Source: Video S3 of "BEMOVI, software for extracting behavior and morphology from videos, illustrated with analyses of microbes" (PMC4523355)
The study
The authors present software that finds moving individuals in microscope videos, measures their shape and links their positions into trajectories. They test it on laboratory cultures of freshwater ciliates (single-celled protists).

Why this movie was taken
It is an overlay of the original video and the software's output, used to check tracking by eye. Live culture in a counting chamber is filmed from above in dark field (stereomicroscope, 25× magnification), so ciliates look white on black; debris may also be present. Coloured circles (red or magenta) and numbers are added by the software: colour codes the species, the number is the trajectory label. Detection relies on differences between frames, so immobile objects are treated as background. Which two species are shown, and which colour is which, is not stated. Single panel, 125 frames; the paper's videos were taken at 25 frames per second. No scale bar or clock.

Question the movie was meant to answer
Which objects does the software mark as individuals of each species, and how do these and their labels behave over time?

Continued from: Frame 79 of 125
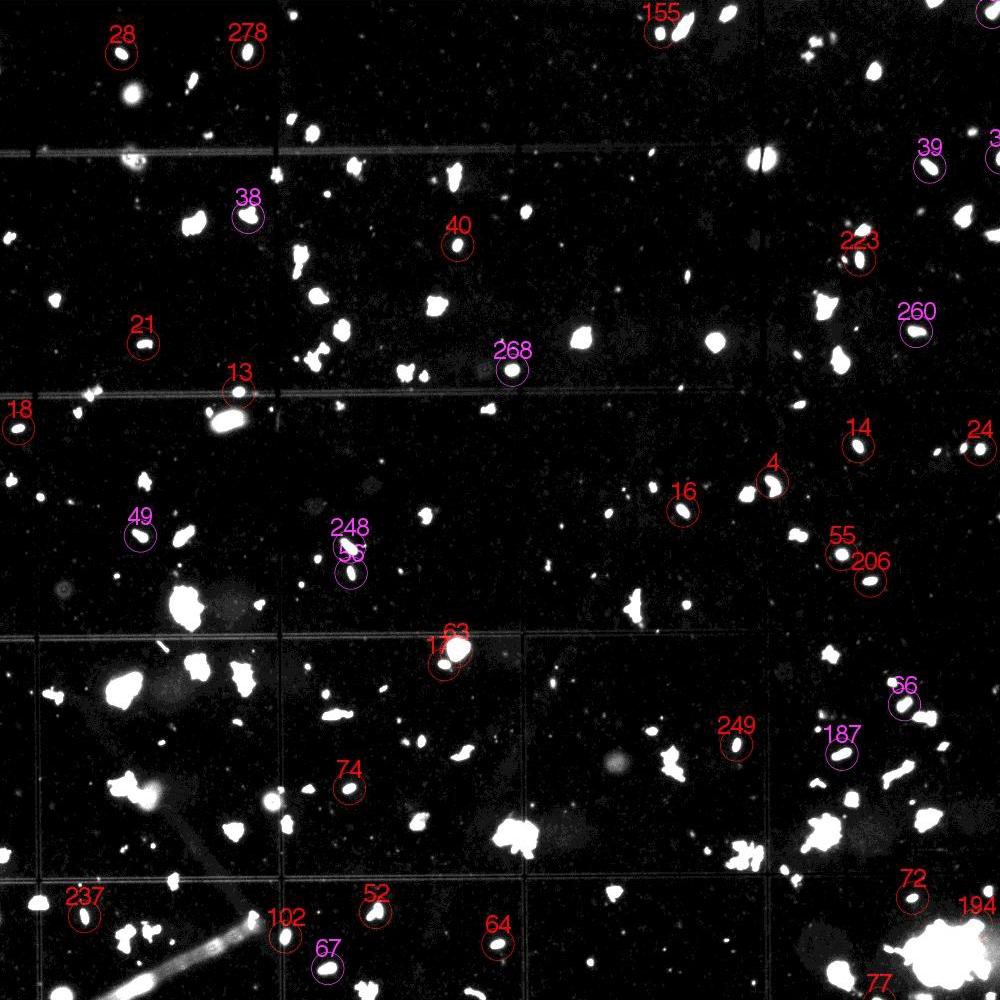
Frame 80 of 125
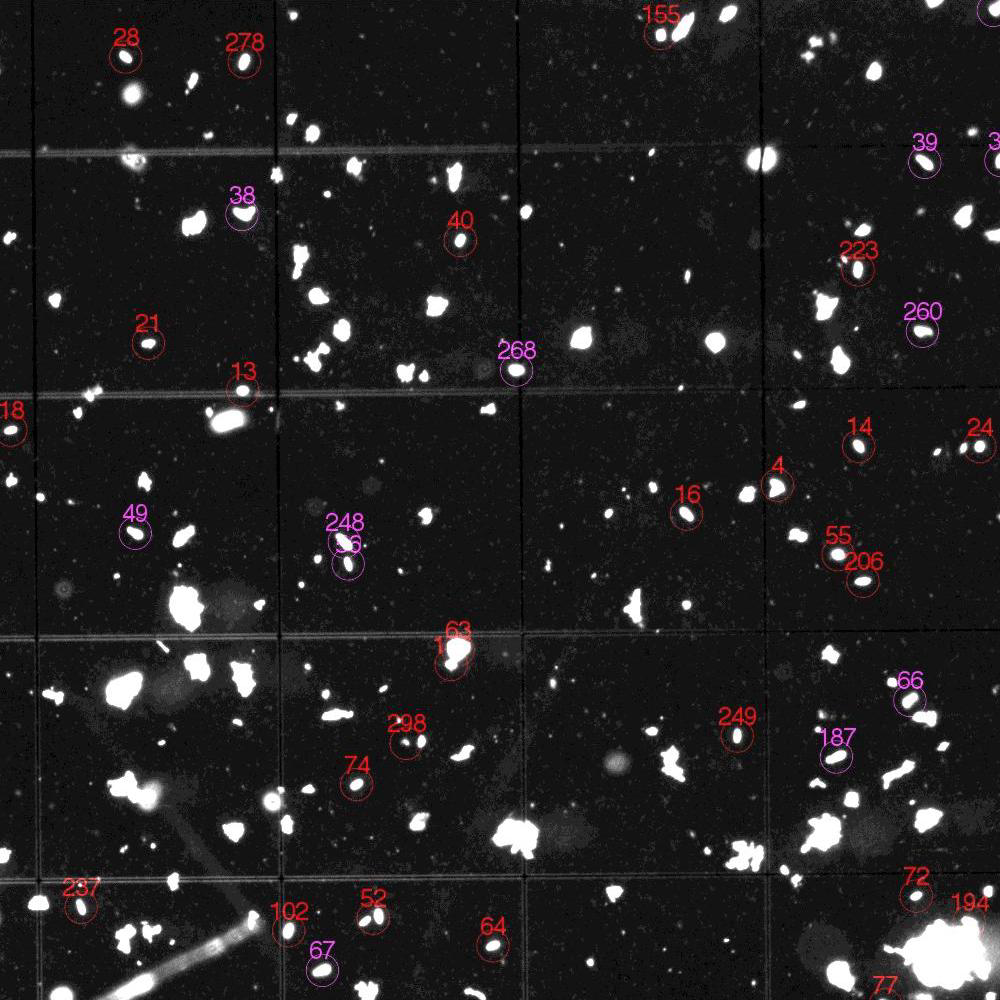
Cells 261 and 52 have now uncovered each other. The joint outline splits into two ovals with a narrow dark gap and differently angled long axes, while the single label 52 still spans both. Both cells come out whole, so neither engulfed the other, and separation this soon after near-complete overlap favours crossing at different depths. A brief touch remains possible. The slimmer oval is probably 261, which was the slimmer cell before they met.

Cell 268 lengthens again and advances by roughly a quarter of a body length along its new axis. Its cilia are probably shifting from pivoting the body to driving it forward, though one step cannot show the turn is over. Cell 24 still looks round and barely moves.

Cell 176 now merges with the clump hiding 63, without visibly turning away, and 56 keeps closing on 248.

New label 298 marks a speck that was already there and has not moved, so it is probably a false detection rather than a swimmer; nothing visible here explains why it was picked up.

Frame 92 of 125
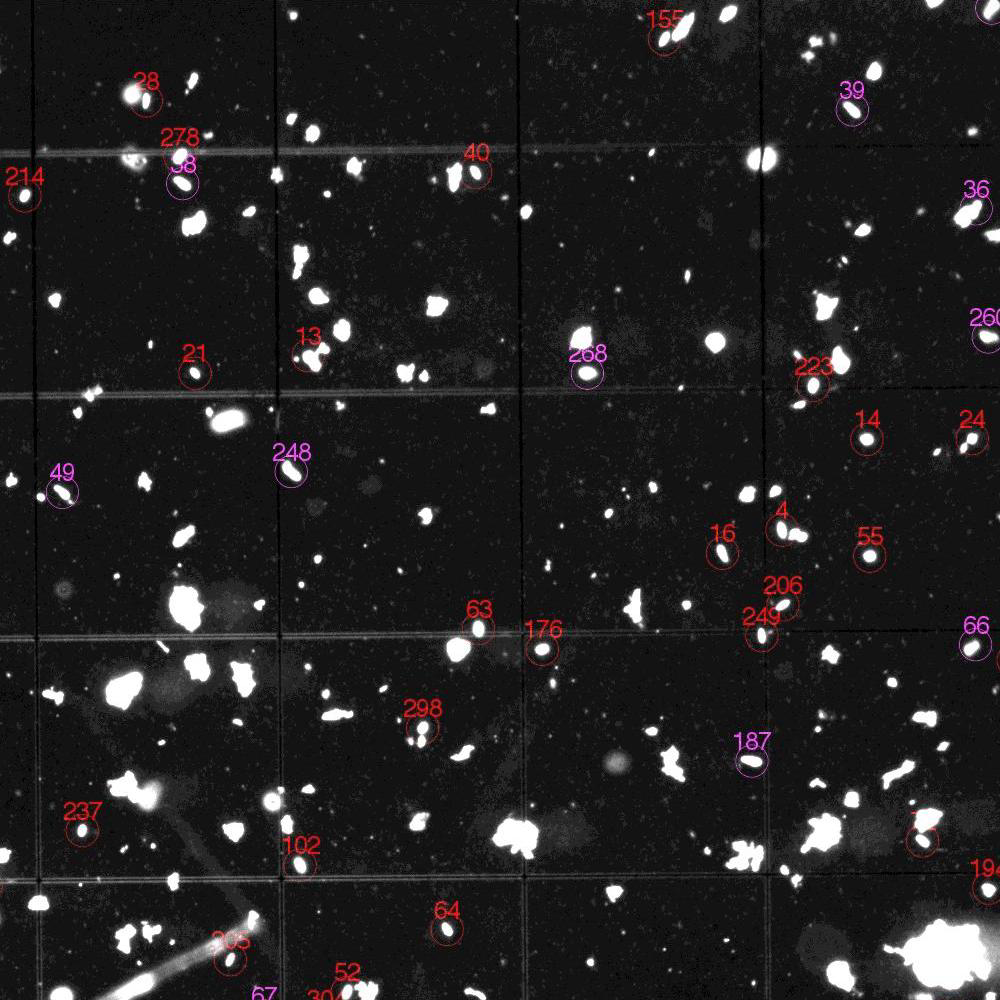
The ciliates settle several open encounters as passes. The two ovals from the 52 crossing keep separating as 52 and 304. Cell 176 skirts the edge of the clump without slowing and overtakes 63, which emerges later on another heading. Cells 194 and 223 also leave their aggregates; 194 meets 72 on its way, and their numbers probably swap.

Cell 268 has finished its turn, its axis apparently having swung through most of a circle: it now swims steadily for several body lengths, so its cilia have returned from pivoting the body to driving it forward. Cell 55 stops and moves back the other way as 206 passes, while its outline lengthens and its axis swings much less than a half-turn. A brief ciliary reversal fits this better than a U-turn; contact or flow from 206 could have triggered it, but 55 was already slow and tilting.

Cell 56 catches 248, and they travel side by side under one marker, sometimes with a dark gap between them, so not attached.

Label 298 has jumped to the former 74. As that cell swam over the specks it pushed one small particle about a third of a body length, so it came close enough to touch it or drag it by flow.

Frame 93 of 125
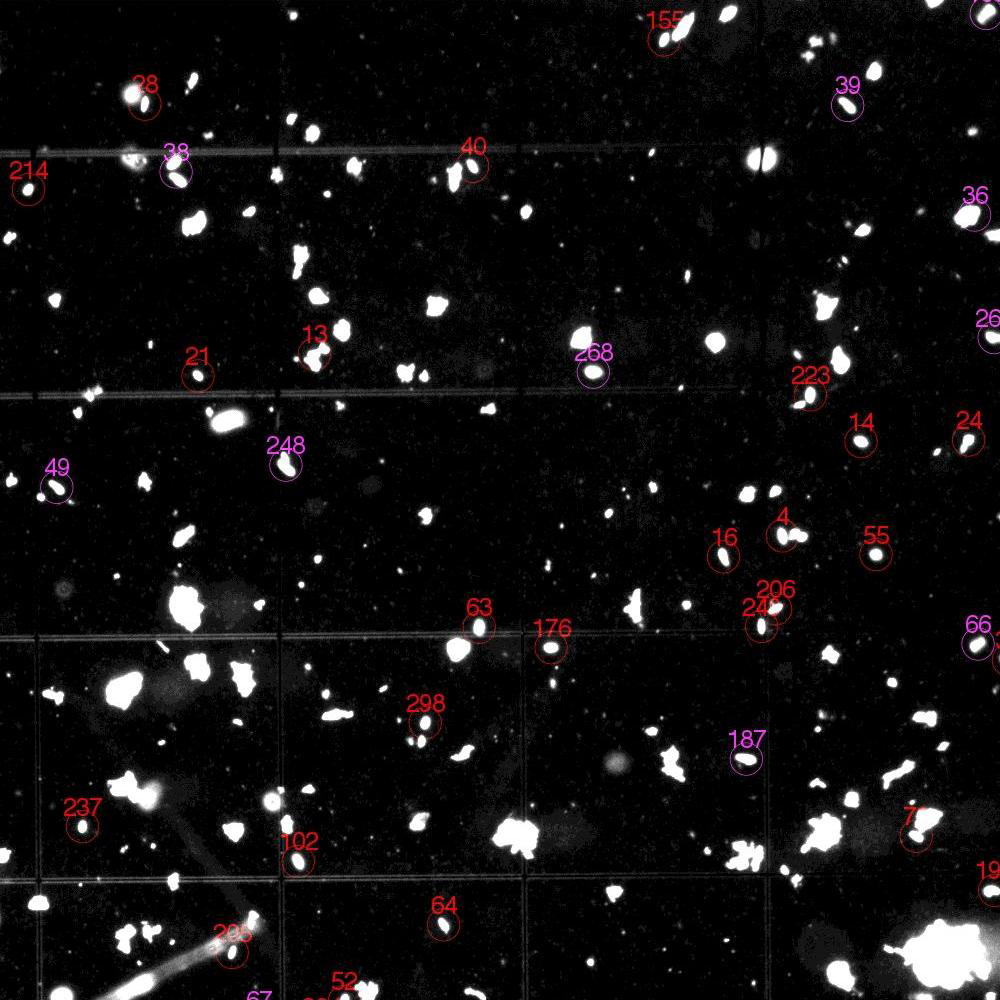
The ciliates keep swimming on their established courses, and two approaches tighten without visible braking or backing up. Cell 38 and the smaller 278 draw together, and one marker, 38, now sits between the two bodies. Lost label 278 therefore reflects two swimmers read as one individual, not a cell that stopped. Cells 206 and 249 also converge to a narrow gap, each still advancing along its own long axis; 0.04 s is too short to reveal a response.

Cell 55 stays nearly round yet moves almost half its width farther from 206. Its cilia are thus propelling it across the view, although it may still be tilted. This continued departure does not decide between a contact response and an independent turn.

Cell 298 slides off a speck that stays behind, whereas 223 reaches a small elongated body and 24 merges further with another. Cell 248's joint outline moves on, still unresolved, consistent with 56 travelling alongside it. None of these contacts shows feeding.

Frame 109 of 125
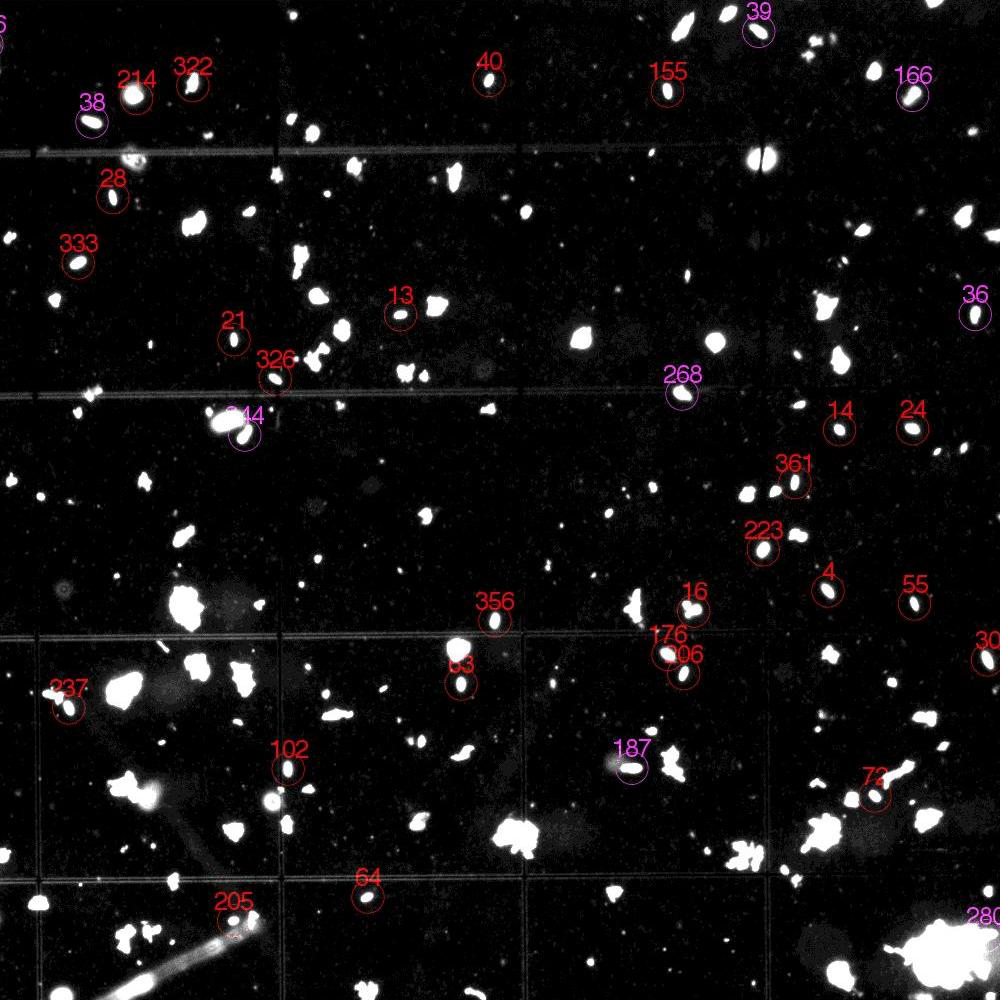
The ciliates keep swimming through close encounters as whole cells on their own courses. Cells 206 and 249 pass; 249, relabelled 330, skirts 4 and meets 223 head-on. They share one outline, then part, with 330 probably continuing as 361. Cells 38 and 278 also separate, the smaller probably becoming 333. Cell 63 stops, comes back against its clump and crosses 298, which runs on as 356 while 63 leaves on the far side.

The outline labelled 248 splits, and the smaller, faster former 56 moves ahead as 326, supporting travel alongside without attachment. It then crosses 21, and those labels probably swap. Cell 248, probably now 344, lingers at the large oval for about 0.3 s with its axis turned. It could be turning, obstructed or feeding.

Cell 55 curves smoothly onto another heading and lengthens along it, well away from 206, so it can steer without a neighbour, though this does not settle why it doubled back earlier. Cell 14 almost stops in open fluid, so slowing need not involve an obstacle; swimming in depth could hide some motion. Cell 187 crosses a clump and emerges still on course.

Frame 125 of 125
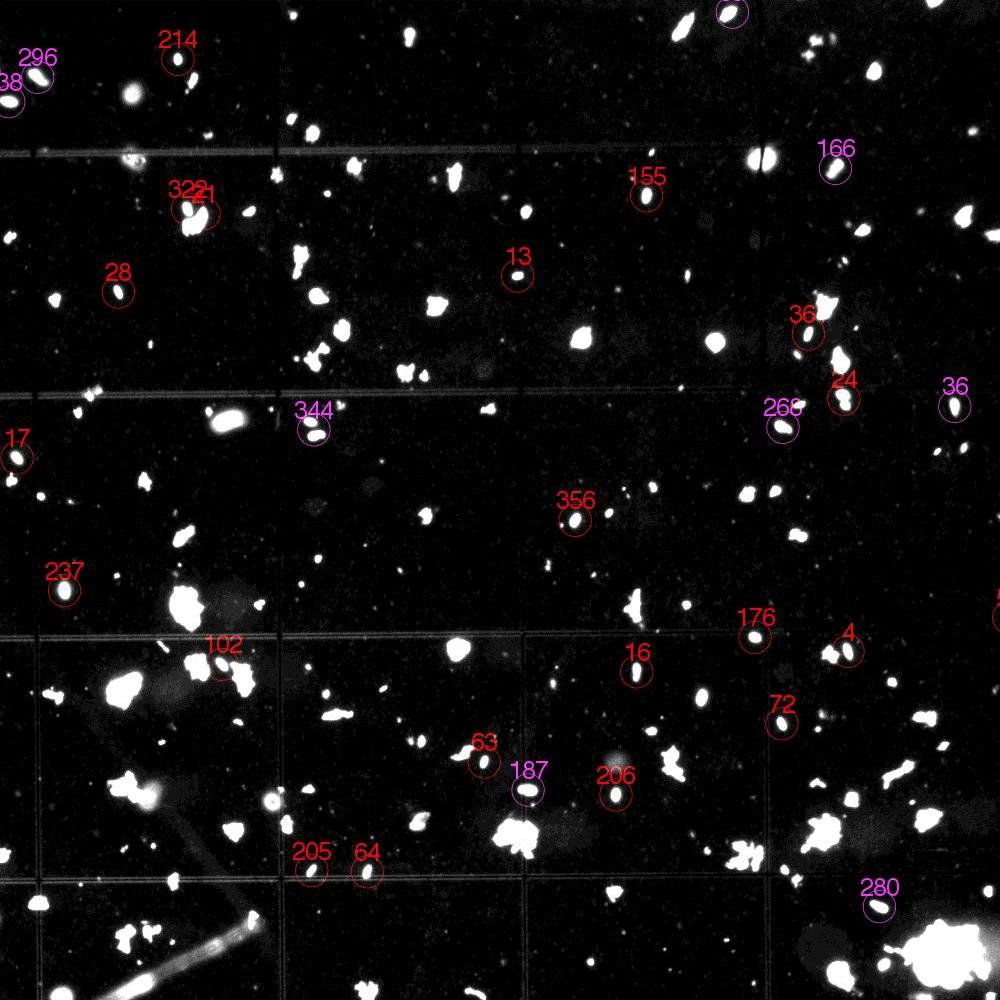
The ciliates end the movie still swimming, and their pauses again resolve into turns or passes. Cell 14, compact and nearly stationary at frame 109, lengthens along a new axis and slowly advances, so its stall was probably a tilt through a turn. Cell 24 then curves into it, and they share one two-lobed outline. Cell 64 also swings its axis while moving little.

Cell 344 leaves the large oval within about 0.12 s, so it was not trapped; 326 has since converged on it, leaving two bodies under one marker. Cells 223 and 176 touch or overlap for about 0.1 s, then separate: 176 continues, while old 223 swims on unlabelled. Movement alone therefore does not guarantee a label.

Cell 280 comes clear of the largest aggregate and 205 of the fibre. Cells 21 and 322 have just met the same clump from opposite sides. Visible swimming suits exploration, but the movie never shows food uptake, and helical propulsion remains an inference.

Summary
Ciliates propel themselves with beating cilia; in Paramecium, membrane potential and calcium entry control reversals and turns (PMC8208649). By 0.12 s, neighbouring cells were swimming on independent courses along their long axes, so bulk flow cannot explain the motion. Most kept moving forward for all 5 s, with gradual curves and gentle weaving consistent with helical swimming, though rotation was never resolved. Cell 21 doubled back between about 0.3 and 0.9 s, but its axis swung smoothly through nearly half a turn, so this was a tight U-turn. Cell 28 is the best candidate reversal: at about 2.8–3.0 s it backed nearly a body length along its axis, then pivoted away. Cell 55 probably did similarly at 3.3–3.5 s. Cell 268 pivoted almost in place at 2.8–3.2 s, then swam steadily; cell 14 stalled near 4.3 s and later lengthened along a new axis. Most meetings ended as passes: 56 and 178 merged at 2.0 s and separated within about 0.12 s, while 52 and 261 overlapped and uncovered at 3.0–3.2 s. Cells crossed or skirted clumps and usually left quickly. No feeding was shown.

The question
The movie answers partly. One colour marks mostly small, compact ovals and the other mostly larger, longer cells (frame 1), but size and speed overlap, and the movie cannot name either species or verify every assignment. Isolated swimmers usually keep their labels, such as 4, 16, 49 and 187. Labels fail mainly at contacts. Numbers exchange between 14 and its neighbour (by frame 24), 67 and 77 (frames 21–24), 63 and 67 (39–42), 36 and 166 (57–61) and 72 and 194 (85–88), and 52 merges with 261 (76–80). Colour follows the number, so one broad cell is marked as the smaller species until about frame 40 and the larger afterwards, and at frame 68 label 56 carries the larger species' colour on a small cell. Label 298 briefly marks a stationary speck (frame 80). At frame 125, 24 and 344 each cover two bodies, and old 223 swims unlabelled. In the companion tracking video of the same sample, old 223 and the slow swimmer beside 18 do carry numbers (396 and 22), so they were tracked but given no species mark here.

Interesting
1. Cells turned in different ways. Cell 21 swung round in tight curves, 268, 16 and 14 pivoted with little advance, and 28 backed up before pivoting. I am fairly sure of the backing in 28, because it stayed elongated throughout, but not of its cause: it was in open fluid, so it could be spontaneous. High-speed imaging of the cilia with a simultaneous side view could separate reversal, uneven drive and swimming in depth.

2. Close encounters rarely produced visible avoidance; 66 and 187 passed side by side on course (frame 76). Of about 160 stationary bodies, only one small particle clearly shifted, by about a third of a body length as former 74 swam over it (frames 88–91). Most crossings may therefore be at another depth, or the bodies may be stuck to the chamber. Confidence is moderate that courses persist, low about contact itself. Three-dimensional tracking, or a thinner chamber forcing contact, would test this.

3. A small cell first labelled 77 (then 67, 63 and 56) caught 248, travelled beside it and then moved ahead as 326 (frames 68–109). This could be chance, flow coupling or following. Confidence in any interaction is low, because its speed and shared heading suffice. Comparing many pairs with randomised trajectories, and mapping flow around pairs with tracer particles, would test it.

